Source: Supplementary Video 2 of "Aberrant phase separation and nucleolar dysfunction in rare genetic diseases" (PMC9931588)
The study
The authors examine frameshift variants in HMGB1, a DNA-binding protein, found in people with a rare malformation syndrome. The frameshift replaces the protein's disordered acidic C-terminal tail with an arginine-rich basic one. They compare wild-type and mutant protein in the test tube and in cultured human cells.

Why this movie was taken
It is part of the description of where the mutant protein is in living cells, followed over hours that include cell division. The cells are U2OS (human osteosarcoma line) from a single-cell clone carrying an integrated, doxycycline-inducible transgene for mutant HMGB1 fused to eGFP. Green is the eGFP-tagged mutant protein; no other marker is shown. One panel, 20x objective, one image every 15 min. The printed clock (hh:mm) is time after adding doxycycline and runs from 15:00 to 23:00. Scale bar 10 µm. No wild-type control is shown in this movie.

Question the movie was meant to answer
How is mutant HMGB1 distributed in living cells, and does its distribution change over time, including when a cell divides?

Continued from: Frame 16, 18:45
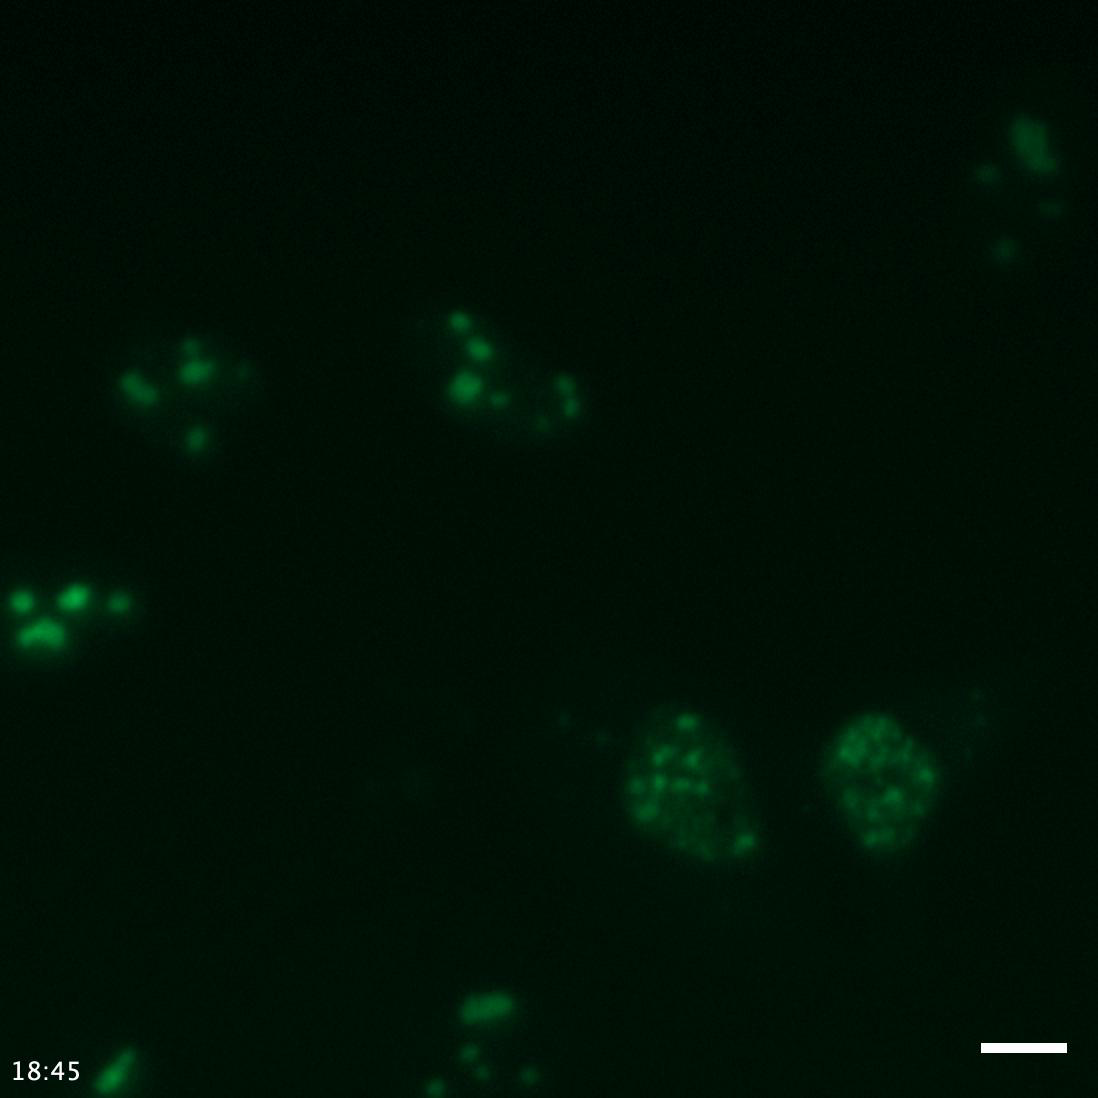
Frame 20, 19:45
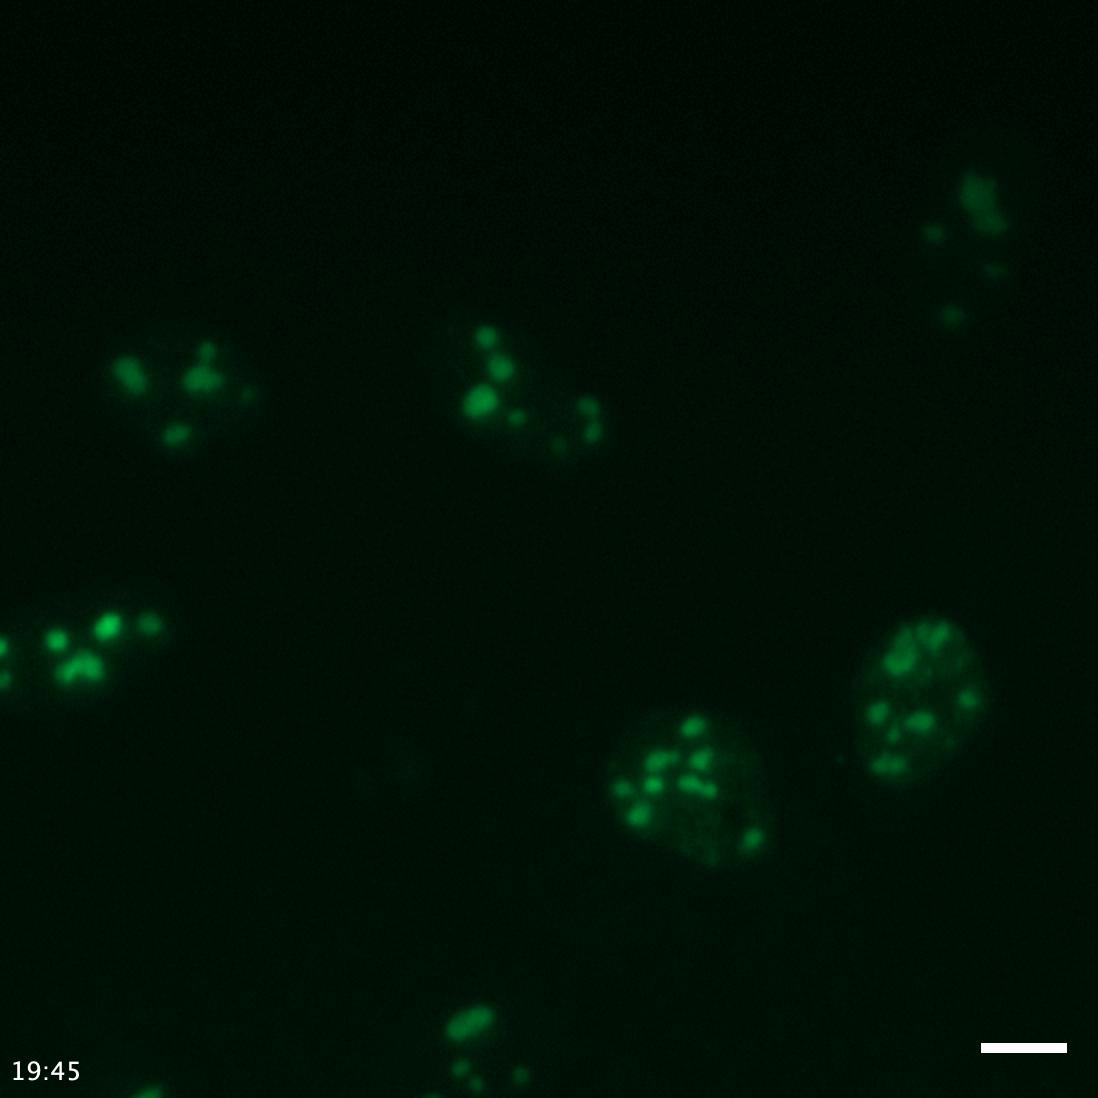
The second pair of daughters is concentrating mutant HMGB1 into fewer, larger nuclear bodies, as expected if nucleoli are maturing in early G1. The left daughter goes from a speckled nucleus to about nine distinct bodies. Most of these sit where brighter spots already stood at 18:45, so they grow mainly in place while the fine specks around them fade: the bodies' share of nuclear signal rises from about 30% to 50%, and the nucleoplasm between them dims by about a fifth, mostly by 19:15. Protein probably moves through the nucleoplasm from prenucleolar bodies or chromatin to sites where rRNA synthesis has resumed. Fusion also contributes: two neighbouring spots, still separate at 18:45, become one continuous rod by 19:15.

The sister follows more slowly: its lower bodies have separated cleanly, but a crowded cluster remains at one end. The sister's nucleus lengthens from about 18 to 21 µm and the left daughter's widens, consistent with chromatin decondensation, import and spreading. Most cytoplasmic specks disappear by 19:15, so their protein may have dissolved and been imported.

The first pair's bodies keep their arrangement but are still gaining protein: their total area grows by about a quarter during this hour, and the rod-like body in one nucleus rounds further. Assembly of new sites ends early, while growth of the existing ones continues.

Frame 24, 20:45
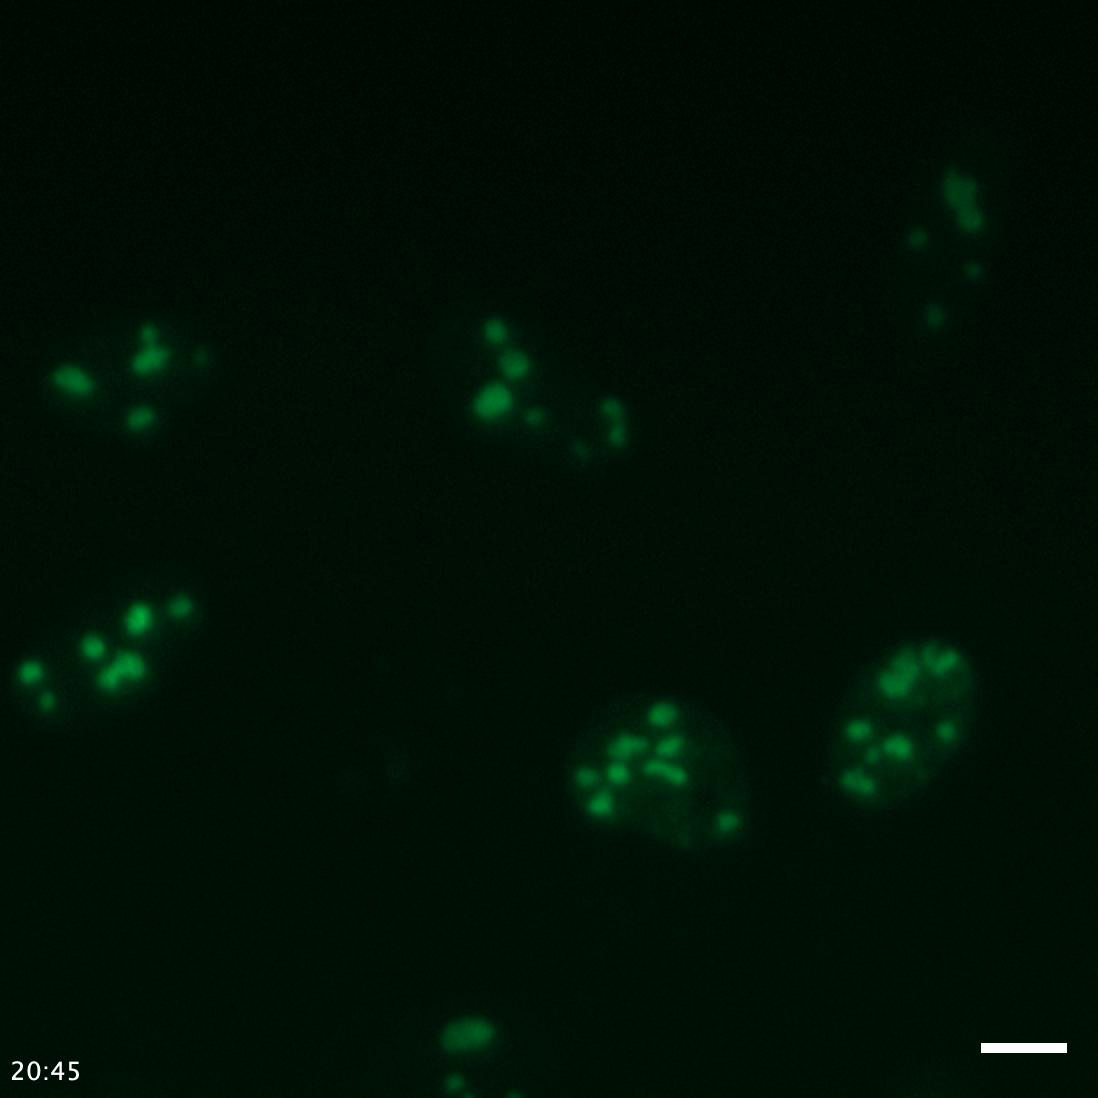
The second pair of daughters has passed from rapid assembly into slow maturation: mutant HMGB1 stays in the same nuclear bodies, with only local remodelling. The left daughter keeps about nine bodies in the same arrangement, and the rod formed by the earlier joining of two spots stays continuous, slightly bent and about 5 µm long without rounding up. In the sister, the crowded end sharpens into distinct lobed bodies. The bodies' share of nuclear signal creeps up in both nuclei, from about 51% to 56% and from 46% to 52%, while the nucleoplasm dims by only a few per cent. Total nuclear signal rises as well, so newly made or newly imported protein probably goes mainly to established sites.

Bodies that stay joined without rounding suggest slow relaxation, which is also normal for human nucleoli, where surface tension is very low and the surrounding chromatin viscous; a gel-like mutant protein network could look the same. Other nuclei also hold their patterns, even one that travels about 4 µm, so its bodies move with the nucleus as a unit. No cell divides in this hour, and without mitosis the distribution is nearly stable.

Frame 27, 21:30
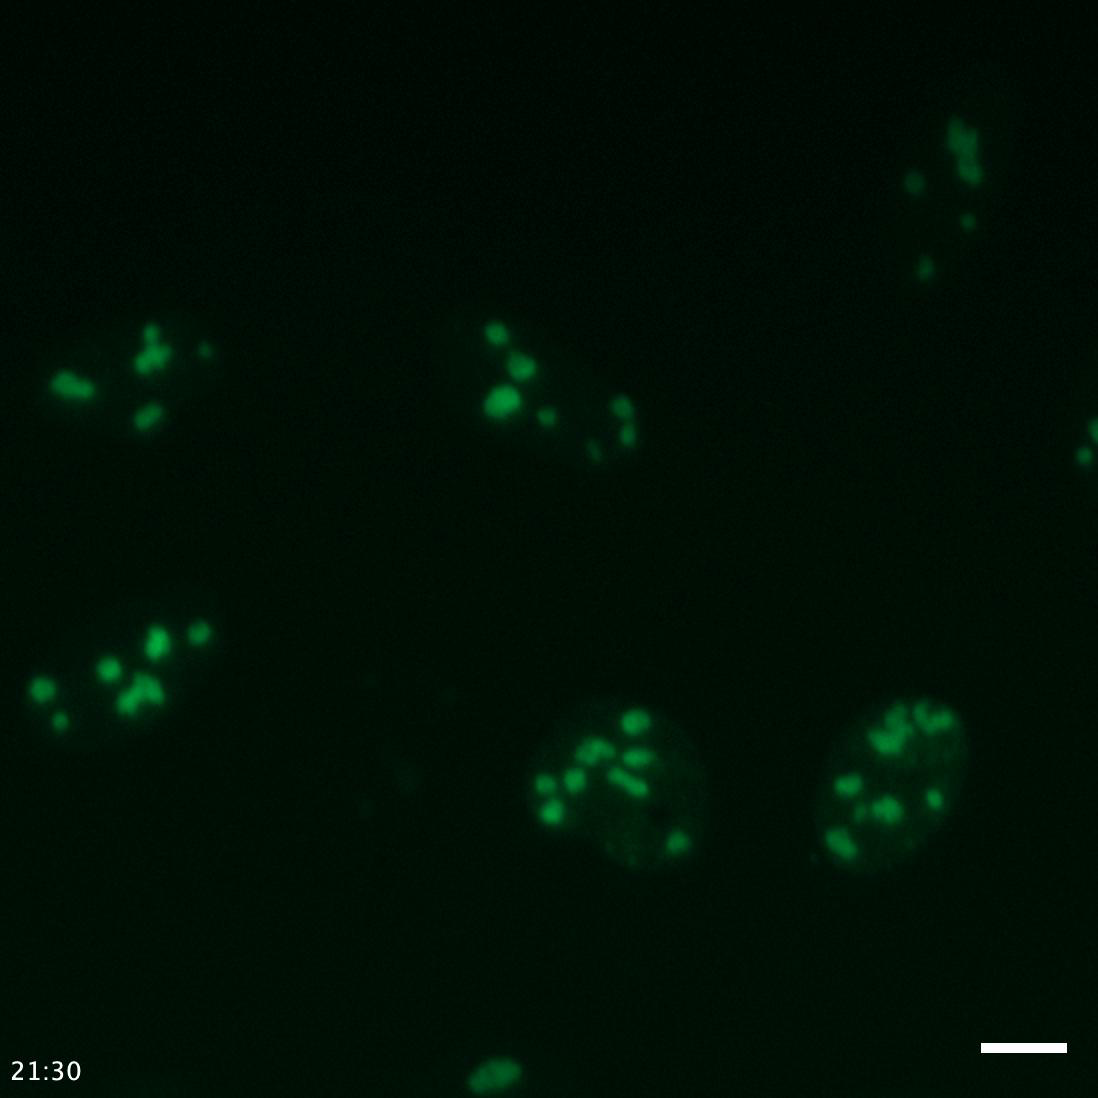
Mutant HMGB1 stays in an almost fixed set of nuclear bodies, so the second pair of daughters, about three hours past anaphase, seems to have reached a stable interphase pattern. The left daughter keeps its roughly nine bodies, and the rod formed by two joined bodies is still about 5 µm long: it straightens a little but does not round up in 45 min. In the sister, a two-lobed body at one end smooths into a single oval, while the lobed cluster at the opposite end stays unrounded. Relaxation is therefore slow and uneven, probably because rDNA and surrounding chromatin constrain the bodies, though internal stiffness would look similar.

The nucleoplasm between the bodies is still clearing: it dims by about 15% in both daughters, against about 7% in an older nucleus nearby, while total nuclear signal hardly changes. Part of this is probably continued recruitment into the bodies, and bleaching or focus may account for the rest. A faint mottled haze remains, so partitioning is strong but incomplete; exchange with this pool cannot be judged without photobleaching.

Both daughters drift about 5–7 µm with their body arrangements intact, suggesting the bodies are held within the nucleus. No cell enters mitosis, and no other interphase nucleus disperses its bodies.

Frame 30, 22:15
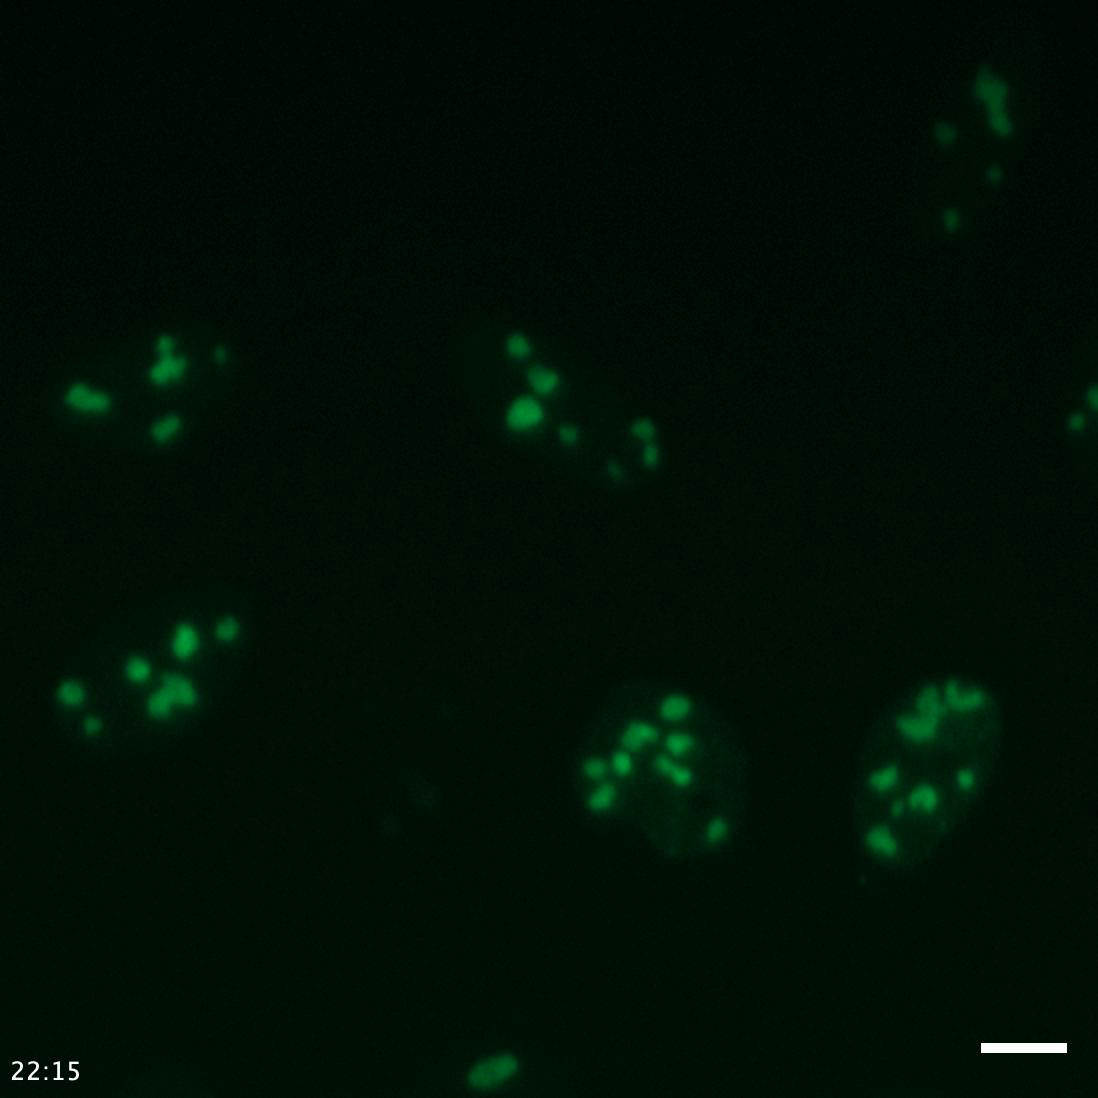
Mutant HMGB1 remains in the same nuclear bodies, so its interphase pattern is holding about four hours after the second pair of daughters passed anaphase. Both of these nuclei move roughly 5 µm with their body arrangements preserved, and no cell enters mitosis.

The informative change is in the left daughter's rod. Over 45 min it becomes uneven, with one lobe brighter and wider than the other and a slight narrowing between them, while it stays between 4 and 5 µm long. Its parts may therefore have joined only partially, or protein may be shifting toward one end, although tilt or focus could also make the lobes look unequal. In other human nucleoli the neck between fusing bodies is visible only for minutes, while full rounding takes hours (PMC6879204). A rod is thus not surprising at this age, but a lasting neck would be. Chromatin and rDNA may hold the lobes apart, or the material may be stiff. In the sister, a compact central body becomes notched, so small deformations continue without consolidation.

The haze between bodies no longer fades measurably in either daughter, and the bodies hold a steady share of the nuclear signal, so recruitment has nearly reached a plateau.

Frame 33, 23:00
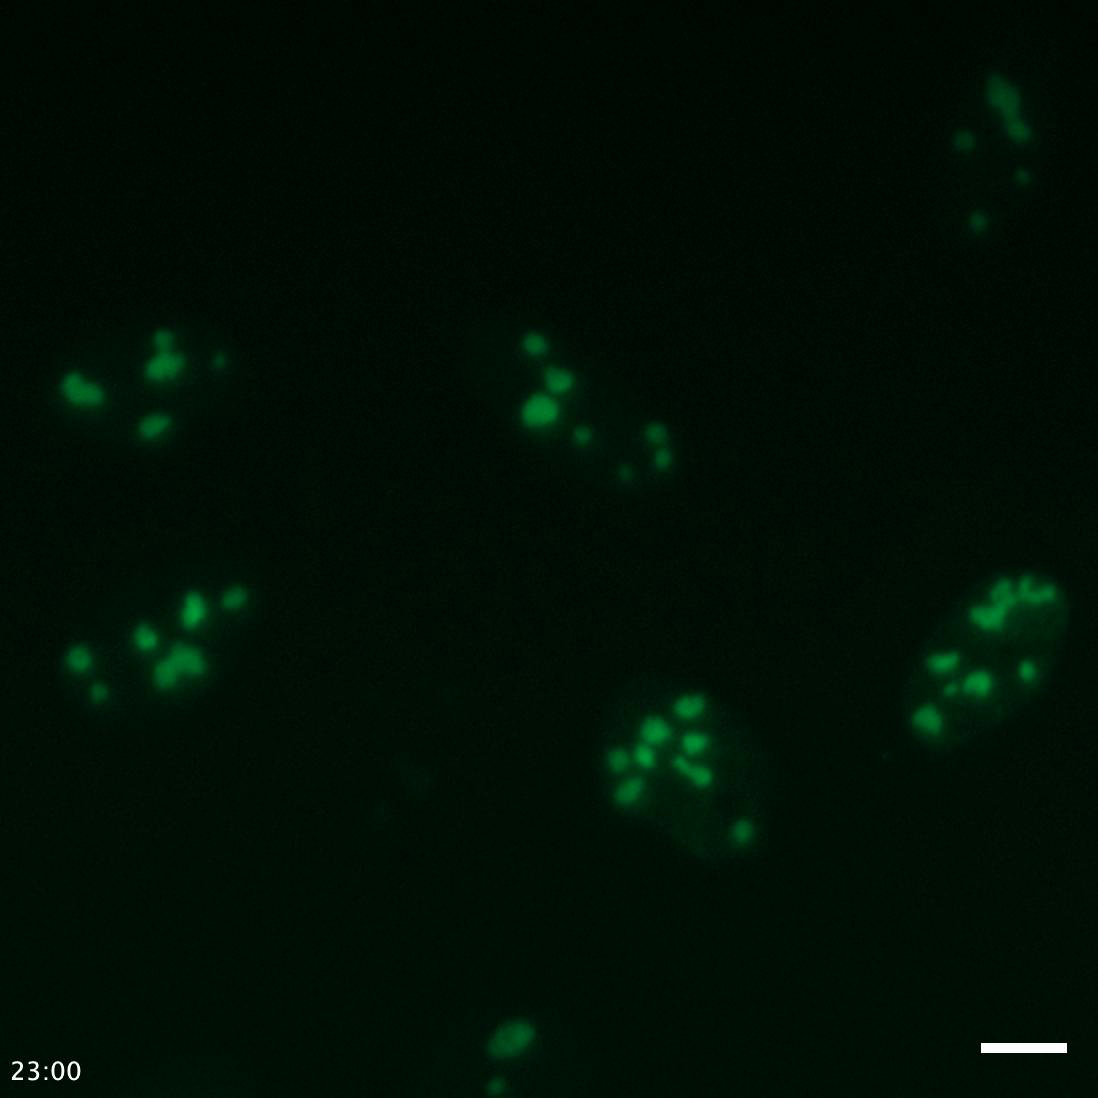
Mutant HMGB1 stays in the same nuclear bodies nearly five hours after the second pair of daughters passed anaphase. The sister's nucleus travels about 14 µm and turns slightly, yet its bodies keep their arrangement, so they are probably anchored in chromatin and carried with it.

Slow local relaxation continues, but unevenly. In the left daughter, one elongated, lobed body becomes compact and rounder by 22:45 and stays so. The rod nearby remains about 5 µm long and unrounded, and its narrowing is still visible through 23:00, with a thin lobe joined to a broader one. A narrowing seen in three successive frames makes a single-frame focus effect unlikely, although lasting tilt could still shape it. Differences between bodies in one nucleus fit local restraint by rDNA and chromatin, since a uniformly stiff protein would be expected to slow all of them; uneven stiffness could also explain them.

No cell divides. Over the movie, mutant HMGB1 occupies stable, nucleolus-like bodies in interphase, disperses in mitosis and returns through many small sites. A nucleolar marker and a wild-type control would be needed to confirm the bodies' identity and what the mutation changes.

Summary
Mutant HMGB1-eGFP partitions into a few dense nuclear bodies, probably nucleoli, where its arginine-rich tail could bind RNA and acidic proteins. At 15:00 these bodies are already established. Through interphase they keep their arrangement as nuclei move, changing shape only slowly, even while the brightest nucleus gains about a fifth more signal by 17:30.

Mitosis resets the pattern. One cell loses its bodies between 16:15 and 16:30, spreads the protein through its cytoplasm with a fraction probably on chromosomes, and is dividing by 17:15. The brightest cell follows: its large body loosens and joins a neighbour at 17:30, the cell has rounded by 17:45, shows a single band at 18:00 and is in late anaphase at 18:15.

The second pair's daughters recover nuclear protein by 18:45, in roughly a dozen to twenty small sites each. Nuclear import, chromatin decondensation and restarting rRNA synthesis would explain this. By 19:45 the left daughter has consolidated to about nine bodies, mainly by growth in place with some fusion, and its sister follows more slowly. The bodies then gain share gradually while the nucleoplasm clears until about 21:30, and both patterns hold until 23:00.

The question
The movie clearly shows the distribution: mutant HMGB1 sits in discrete nuclear bodies in interphase (15:00), disperses in mitosis (16:30–17:15 and 17:45–18:15), returns as many small foci (17:45 and 18:45), and settles into fewer, stable bodies (19:45–23:00). Two divisions follow the same course, and a cell at the corner of the field (15:00–15:45) probably shows the end of a third.

It answers only partly what the bodies are and how they form. Nucleolar identity rests on shape and cell-cycle behaviour, without a marker. The 15 min interval misses most of disassembly and the onset of anaphase. Without wild-type cells, the movie cannot attribute the pattern to the mutation, and it does not measure exchange or nucleolar function.

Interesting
First, bodies relax very unequally. A rod-like body in one of the first pair's daughters goes from about three times as long as wide at 18:00 to one and a half times by 19:45, while a rod in the second pair, joined by 19:15, is still about 5 µm long and unevenly lobed at 23:00. Normal human nucleoli also take hours to round up, although their necks vanish within minutes (PMC6879204), so slow rounding alone is no evidence of stiffening. Local chromatin restraint seems the simpler explanation, since chromatin is predicted to hinder nucleolar coalescence (PMC8613291). FRAP and fusion timing against a neutral nucleolar marker, with and without mutant protein, would test this.

Second, a brighter fraction follows the presumed chromosomes (16:45–18:15). Retained HMG boxes could hold it, or the Ki-67-dependent perichromosomal layer that gathers nucleolar proteins in mitosis (PMC4032110). I am fairly confident of the enrichment, less so of its location. Confocal imaging with DNA and Ki-67 markers, plus HMG-box mutants, would separate these.

Third, the brighter mother's daughters consolidate more slowly at matched age. An hour after the first anaphase frame, bodies hold roughly 50–57% of nuclear signal in the dimmer family but 29–45% in the brighter one; by three and a half hours the gap has narrowed. Higher expression might saturate nucleolar sites, but two families make this a guess. Doxycycline titration, with body number and share scored at matched times after anaphase, would test it.

